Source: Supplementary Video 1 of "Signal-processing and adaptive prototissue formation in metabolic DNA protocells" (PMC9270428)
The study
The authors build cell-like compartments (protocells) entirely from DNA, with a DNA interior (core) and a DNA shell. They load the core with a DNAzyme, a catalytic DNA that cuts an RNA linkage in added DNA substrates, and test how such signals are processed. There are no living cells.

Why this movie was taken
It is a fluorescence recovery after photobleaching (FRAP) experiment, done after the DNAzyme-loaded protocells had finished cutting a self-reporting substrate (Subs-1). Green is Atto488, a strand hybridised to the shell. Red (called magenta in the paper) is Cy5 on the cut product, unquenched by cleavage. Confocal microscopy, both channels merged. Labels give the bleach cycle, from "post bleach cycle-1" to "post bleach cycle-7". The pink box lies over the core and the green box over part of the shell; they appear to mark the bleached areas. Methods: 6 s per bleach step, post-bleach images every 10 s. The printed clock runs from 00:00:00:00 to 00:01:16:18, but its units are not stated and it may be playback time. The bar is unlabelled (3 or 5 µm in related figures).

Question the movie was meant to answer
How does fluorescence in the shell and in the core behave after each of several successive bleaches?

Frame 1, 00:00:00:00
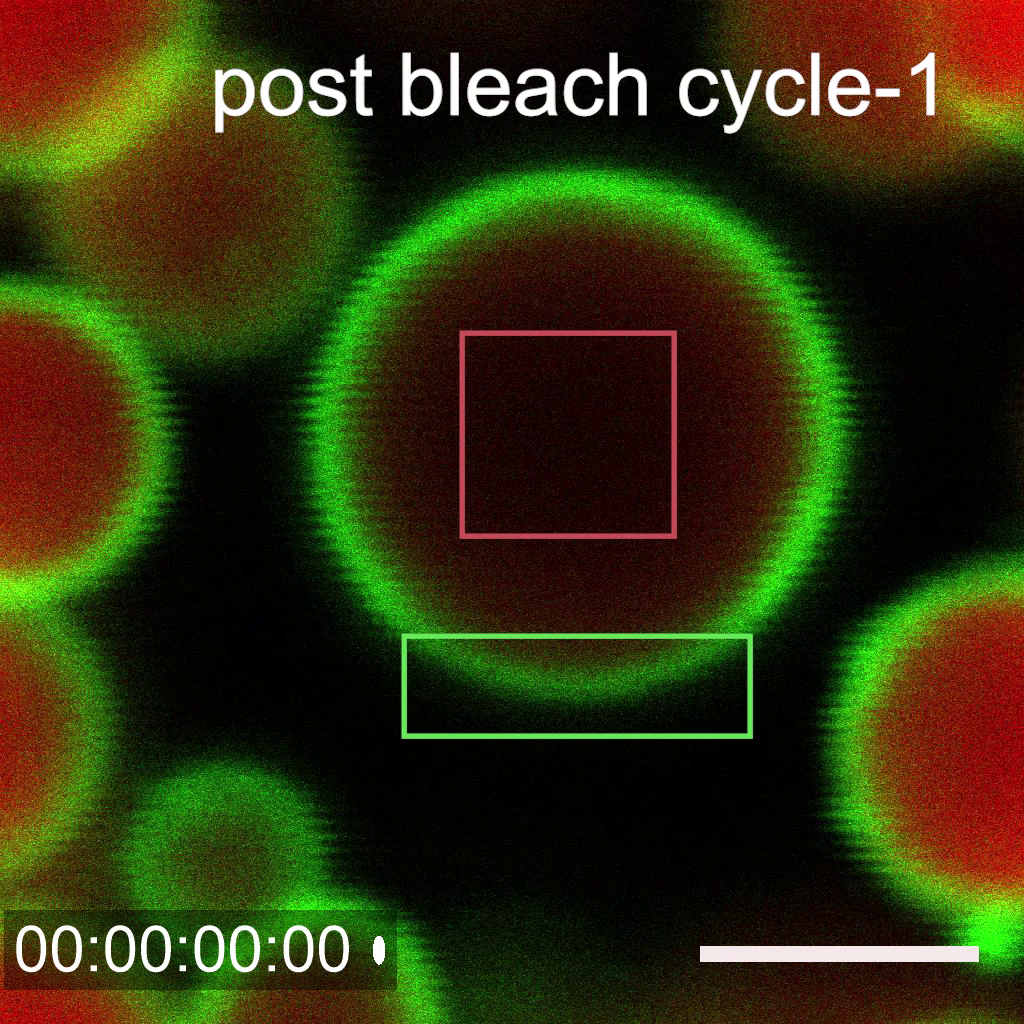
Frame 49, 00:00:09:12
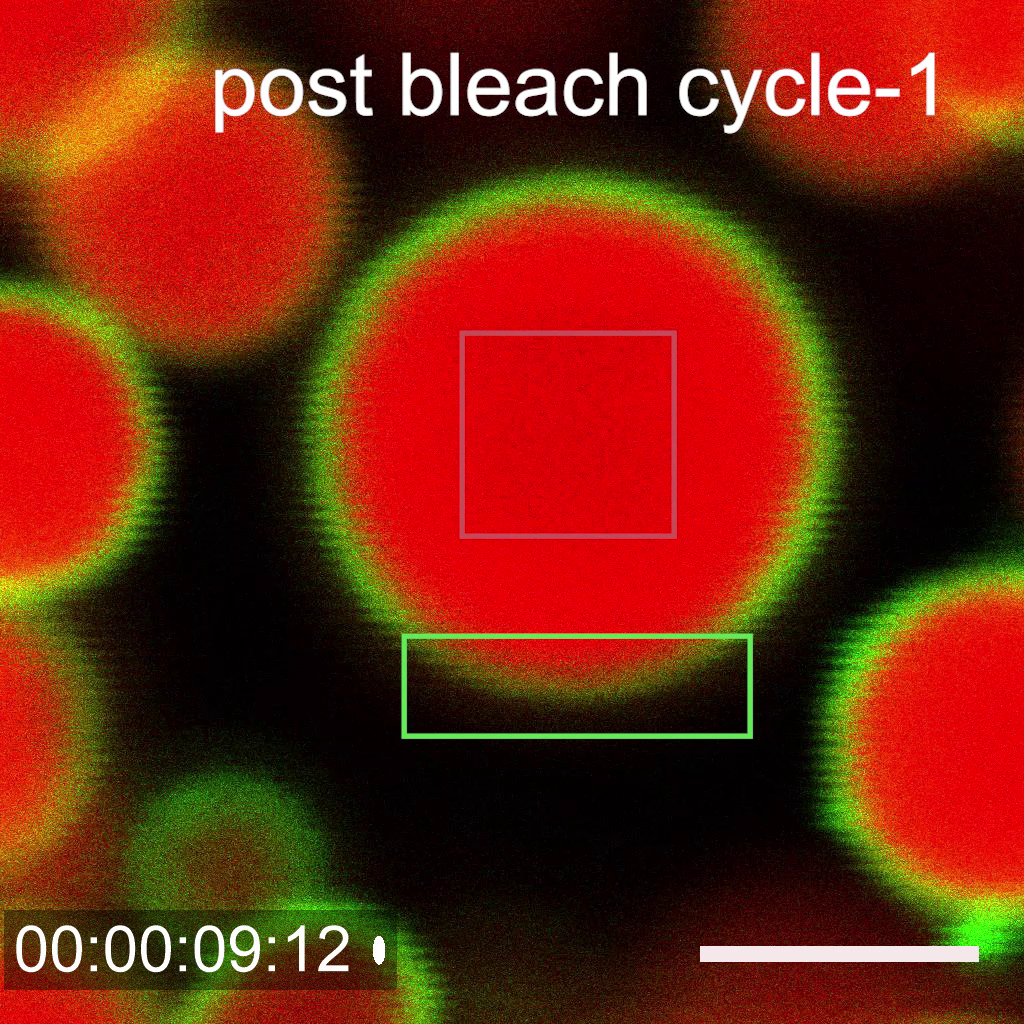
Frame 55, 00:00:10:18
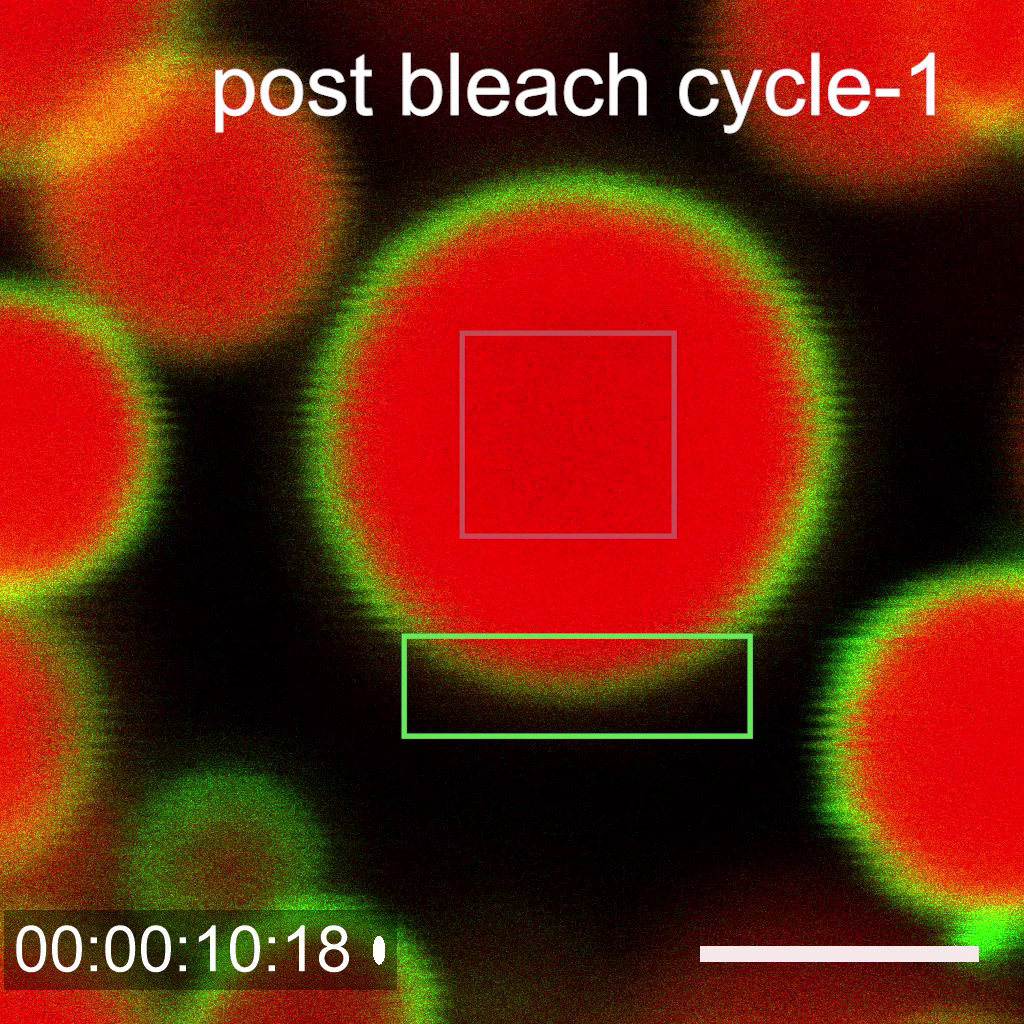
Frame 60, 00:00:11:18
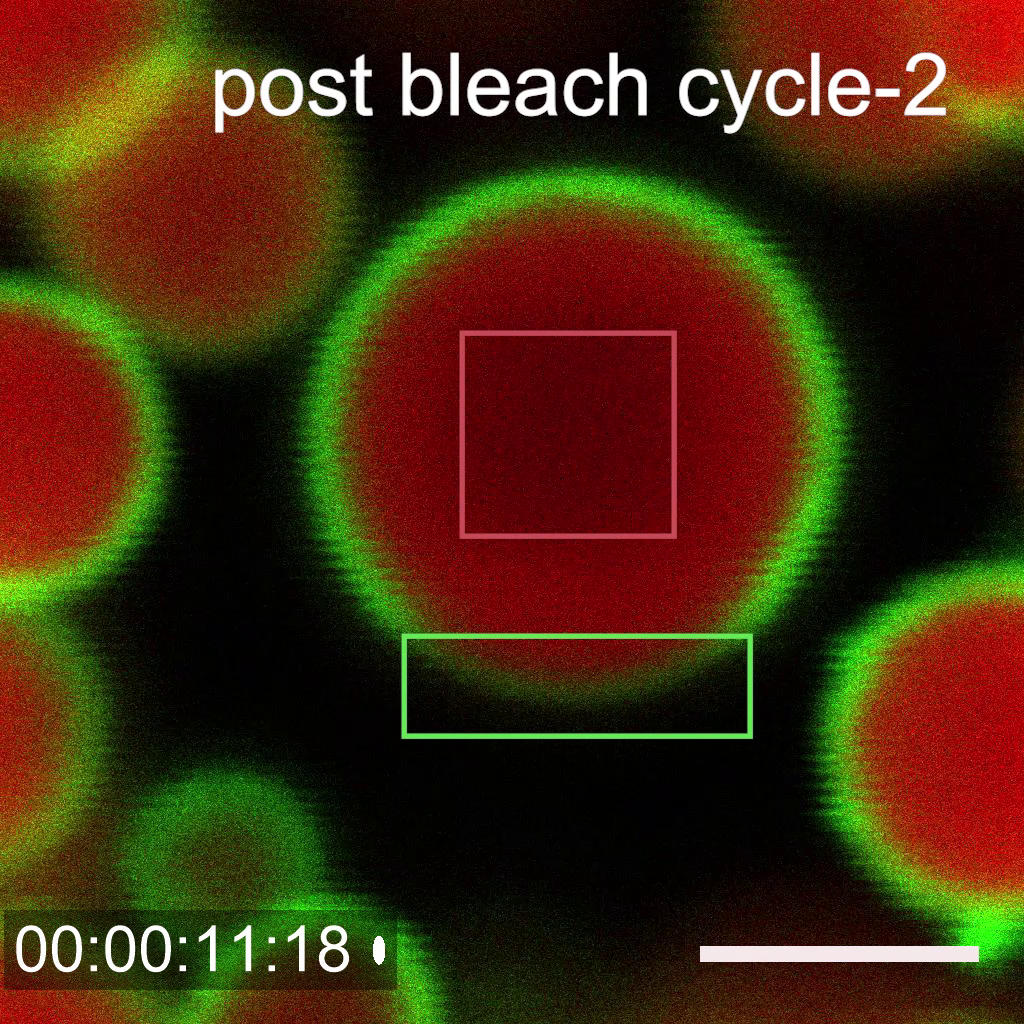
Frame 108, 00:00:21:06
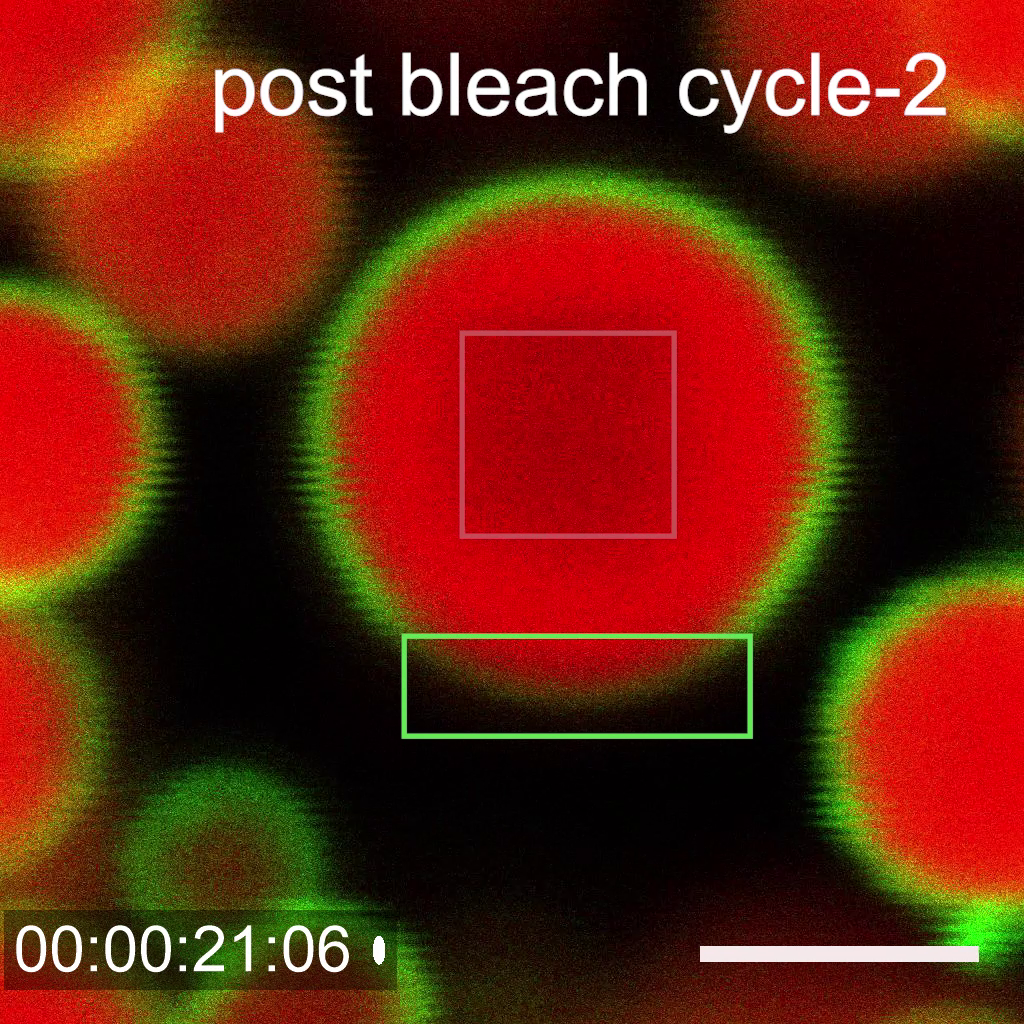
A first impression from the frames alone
Shell Atto488 brightens when core Cy5 is bleached and fades as Cy5 returns, in repeated cycles. Seen: the unboxed shell is more intense in Atto488 soon after bleaches and duller at plateaus, on top of a lasting decline. Established: energy transfer requires donor and acceptor within roughly 10 nm. Inference: some cleaved product lies inside the shell layer and quenches Atto488, which would make the shell an optical reporter of product penetration. Alternatives are merged-display mixing, or a reversible Atto488 dark state built up by imaging and reset during bleaching.

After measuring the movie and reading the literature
Shell's green flicker is mostly a video-colour artefact
The green shell looks brighter in the movie each time the red dye is bleached, but most of that jump is what the movie's colour encoding would produce by subtracting green wherever red is bright, and the few per cent left over cannot be assigned to energy transfer from this movie.

Claim tested: Atto488 in the DNA shell brightens when the Cy5 product is bleached and fades as Cy5 returns, because product inside the shell takes energy from Atto488. The decisive tests (raw Atto488 channel, donor lifetime, a Cy5-free control) cannot be run on this movie.

The displayed pattern is real. Green steps up in 8 of 8 objects at 6 of 6 bleach boundaries. In the unboxed target shell the step is 17%, falling to 8%, and green declines as red returns.

Displayed green, however, is not a clean Atto488 signal. It is lowered wherever red is high, by 0.09-0.13 units per red unit, and this additive description beats a quenching-like one at 6 of 6 boundaries, modestly. A common video colour mismatch (BT.709 encoded, BT.601 decoded) predicts 0.115 and full red near 233; 229 is seen. That cause is inferred and could lie in decoding. With Atto488 held fixed, Cy5 change plus this matrix reproduces about 65% of the shell step and all of the inner-side step, but only 31% on the outer side. Using mostly-unclipped pixels, correction shrinks the step in 48 of 48 pairs, by 76% on average. Separate Atto488 panels in Supplementary Fig. 6 keep haze in the right neighbour's core that the movie loses (by eye, one neighbour).

A residual averaging 3.4% remains, above zero in 42 of 48 pairs. Is it energy transfer? Against: it is the same in the target and in a neighbour with little Cy5, it does not follow fractional Cy5 loss (Spearman -0.05), and the interaction term has the wrong sign at 4 of 6 boundaries. For: it shrinks as Cy5 is used up, and rises with absolute Cy5 loss when all pairs are pooled (0.45), although within boundaries this weakens to 0.24, p = 0.09. At the last two boundaries the residual is largest where Cy5 fell most. Weak quenching is therefore not excluded. Reversible dye fading, known in kind from FRAP (PMC4169462), focus change, laser drift or imperfect correction are together likelier; none is tested.

The paper plots only the boxed shell and does not discuss the rest. Supplementary Fig. 7 shows merged images only. The nearest paper opened, PMC2571114, already requires cross-talk correction before reading donor brightening as FRET, so nothing biological is left as new.

Verdict: the flicker is in the movie, most of it is explained by display colour, and the energy-transfer reading is not supported. It holds for one field in one experiment.

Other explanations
FRET from shell Atto488 to product Cy5 (about 15% that it makes a measurable part of the residual; under 5% that it makes most of the displayed step). 
For: residual shrinks over cycles as Cy5 is used up; pooled over 48 pairs it rises with absolute Cy5 loss (Spearman 0.45, p = 0.002), but cycle number confounds this, and within boundaries it is 0.24, p = 0.09, with no single boundary significant (0 of 6); the fitted interaction has the quenching sign at 2 of 6 boundaries (+0.02, +0.08); at boundaries 5 and 6 the residual is highest in the bins of greatest Cy5 loss (1.06-1.11); flow-cytometry Atto488 dips slightly as Cy5 rises (Fig. 2f, by eye). 
Against: no relation to fractional Cy5 loss (Spearman -0.05, p = 0.76), the first reader's own proposed test; low-Cy5 neighbour has the same residual as the target; the target's Cy5-rich inner side has observed/predicted 0.93-0.98 at 5 of 6 boundaries (1.04 at the sixth), lowest where FRET should be greatest (clipping limits this band); interaction negative at 4 of 6, while simulated 10-20% quenching gives +0.06 to +0.14.
Reversible Atto488 dark state reset during the bleach pause (about 40% for the residual). For: similar in the low-Cy5 neighbour. Against: residual almost vanishes in late cycles; no direct test.
Laser, detector or focus change (about 30% for the residual). For: field-wide; target outer edge has the largest residual (1.25 falling to 1.01). Against: Cy5 ratios differ by object, so one gain factor does not explain red.
Noise or repeated frames (under 2%): repeats removed.

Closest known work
PMC2571114 (opened), nearest: acceptor-photobleaching FRET analysis, requiring corrections for donor bleaching, acceptor cross-talk into the donor channel, partial acceptor bleaching and image shift. Same: donor brightening after acceptor bleaching, and need for cross-talk correction. Differs: cross-talk there is optical; here it is subtractive and inferred to come from video colour. Left as new: nothing biological. 
PMC4169462 (opened): reversible dark states give two-phase fading and distort FRAP. Same: a candidate for the residual. Differs: fluorescent proteins and TMR, not Atto488 on DNA. 
PMC9270428 (source, opened): does not report it. 
PMC8160235 (abstract only): acceptor bleaching with donor lifetime, the deciding kind of test. 
One search for colour-matrix artefacts in microscopy movies found no match, which is not proof of absence.

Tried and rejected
Raw green profiles alone looked like donor dequenching with an inner-side bias; withdrawn once mixing was modelled. Proportionality of displayed green gain to Cy5 loss across cycles is not evidence, since mixing and FRET both predict it. Annotation colours could not fix the matrix (original values unknown). First samples of the green aggregate and scale bar hit the wrong pixels; aggregate redone in a check. Exponential fits of unmixed green were unstable in cycles 1 and 7, not used. Unmixed values in clipped cores are unreliable; in the clip-aware prediction the left neighbour kept a residual of 1.08-1.17, which falls to 1.03-1.06 when mostly-unclipped pixels alone are used. My earlier statement that the residual is unrelated to Cy5 was too strong: pooled correlation with absolute loss is positive and depends on the assumed coefficient (0.59 to 0.33).

